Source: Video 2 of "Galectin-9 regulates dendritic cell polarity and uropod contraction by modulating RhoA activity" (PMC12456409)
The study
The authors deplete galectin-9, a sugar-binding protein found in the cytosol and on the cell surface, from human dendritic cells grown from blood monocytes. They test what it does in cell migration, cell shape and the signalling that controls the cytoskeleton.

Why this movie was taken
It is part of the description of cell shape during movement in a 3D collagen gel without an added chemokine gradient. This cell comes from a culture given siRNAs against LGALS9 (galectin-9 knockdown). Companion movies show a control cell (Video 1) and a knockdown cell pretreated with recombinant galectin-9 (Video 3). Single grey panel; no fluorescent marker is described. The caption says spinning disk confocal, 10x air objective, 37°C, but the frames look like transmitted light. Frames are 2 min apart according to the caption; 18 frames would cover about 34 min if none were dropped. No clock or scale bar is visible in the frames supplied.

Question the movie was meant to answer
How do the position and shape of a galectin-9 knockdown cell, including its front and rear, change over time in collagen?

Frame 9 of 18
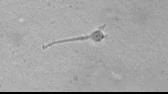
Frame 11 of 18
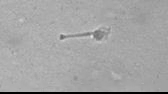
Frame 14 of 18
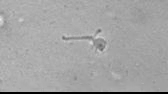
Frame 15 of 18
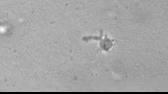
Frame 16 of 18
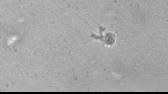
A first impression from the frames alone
Tail and branch line up as one strand, with the body hanging off its side. Seen: in frame 13 the tail runs almost straight past the upper edge of the body into the former front process, as if the two were one strand touching the body. In frame 14 the body lies well to one side, joined by a short neck, while the tail stays straight and meets the neck at a sharp angle. Inference: a stiff element, such as a microtubule bundle or a collagen fibre bundle the cell had followed, may run from rear to former front while the nucleus-containing body slides off it. This is a different geometry from a tail pulled out behind a body.

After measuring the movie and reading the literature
Turning dendritic cell trails two side arms
For one frame the cell's tail and old front arm look like one straight strand with the body beside it, but within two frames they meet at a right angle, so this looks like a turning cell pulling in two arms and not a body sliding off a stiff rod.

The tests that would settle this finding, labelled microtubules or vimentin, collagen reflection and a depth stack, cannot be run on this movie. What follows is the outline of 1 cell in 1 turn.

The cell crawls rightwards on a long tail, then turns and gathers itself up. The first reader saw tail and former front form one straight strand with the body hanging from its side. Part of that holds. The body leaves the tail's line, its offset rising from about 2 px to 5-7 px, near one body radius, and the tail stays straight to frame 14. In frame 13 tail and branch agree in direction within 9-15 degrees.

"One strand" does not hold. Alignment appears in 1 of 5 measurable frames. The bend is 51-79, 9-15, 31-34, 81-90 and roughly 100 degrees in frames 12 to 16. In frames 13-14 the route from tail to branch fades to -8 and -2, while tail to body stays at -24 and -22 and the tail itself reads -28 and -27. Against me, -8 is still darker than blank gel, so a thin link may exist in frame 13. Where tail and branch are clearly joined, frames 15-16, they meet near a right angle.

A straight rod or fibre crossing the junction does not predict that. Instead the far end of the branch stays within about 5 px through frames 13-17, the tail tip within about 2 px through frames 11-14, and the tail's inner end shifts with the body while gel specks stay still. The simplest reading is a turning cell whose old front has stalled, leaving two arms and a departing body joined at a node. Anchorage and tension are inferred. The tail tip also jumps 15-20 px before and after this spell, and matching the branch to the earlier front rests on position alone.

By eye, three-armed or elbowed shapes occur in the 1 control and 1 rescue cell, but the aligned strand in neither. Nothing here ties the geometry to galectin-9.

The paper's Fig. 5A shows this cell, and its 50 min panel is frame 15; the passages read discuss only rear contraction. Figs 2, 4 and S2 plot tracks and speed, not shape. Time labels conflict.

The nearest opened paper, Kopf et al., describes dendritic cells withdrawing losing protrusions, slowly when Lfc is missing. Only a one-frame coincidence of angle remains, so I score it low.

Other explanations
1. Stiff internal bundle (microtubules or vimentin) crossing from tail to branch, about 6%. FOR: agreement within 9-15 deg in frame 13, straight tail, a link slightly darker than blank gel (-8). AGAINST: 81-90 deg bend in frame 15, when the two are best joined; no label. A bundle that bends or breaks at the node is not excluded.
2. One straight collagen fibre under both, about 5%. FOR: cells do follow fibres (general knowledge). AGAINST: tail pivots about 6 deg and its inner end moves 3 px while specks stay still; no shared line in 4 of 5 frames. Separate fibres under each arm are possible; no collagen signal.
3. Chance overlap in projection as the whole account, about 12%. FOR: 1 of 5 frames, pale gap between tail and branch in frames 13-14. AGAINST: tail and branch join at a node in frames 15-16. Overlap may still add to the one aligned frame under the best explanation.
4. Drift, duplicated frame or compression, about 2%. AGAINST: specks fixed, no duplicates, block away from junction.

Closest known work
Nearest: PMC7265309 (Kopf 2020; passages opened). Same: dendritic cells extend several protrusions and retract the losers; cells lacking Lfc/GEF-H1 are elongated in collagen and slow to retract extra protrusions. Differs: mouse cells, Lfc loss, labelled microtubules; no lining up of tail and old front in the passages read. What is left as new: only the brief alignment with a side-hung body, in 1 cell.
PMC4848558 (Bzymek 2016; passages opened). Same: human monocytes in collagen; cites highly branched, long-tailed macrophages without RhoA and RhoB. Differs: cell type, complete Rho loss. The cited original, PMC4215254, could not be opened.
PMC12757058 (passages opened). Same: force balance between three or more competing arms. Differs: macrophages and endothelial cells on hexagonal networks.
Renkawitz 2019 was seen only as a cited title.

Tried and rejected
Plain thresholding cut the tail-branch link in frames 14-15, so I used darkest-path bottlenecks with a tail positive control and blank null. Single-box branch angles were replaced by nine box/threshold choices, which widened frame 12 to 51-79 deg. Tail angle in frame 14 depends on the stretch fitted: -0.3, 2.4-4.0. Branch axis in frame 17 not used. No test across conditions: 1 cell each. Microtubule, vimentin, collagen and depth tests cannot be run on this file. No microns or speeds, as scale and time base conflict.

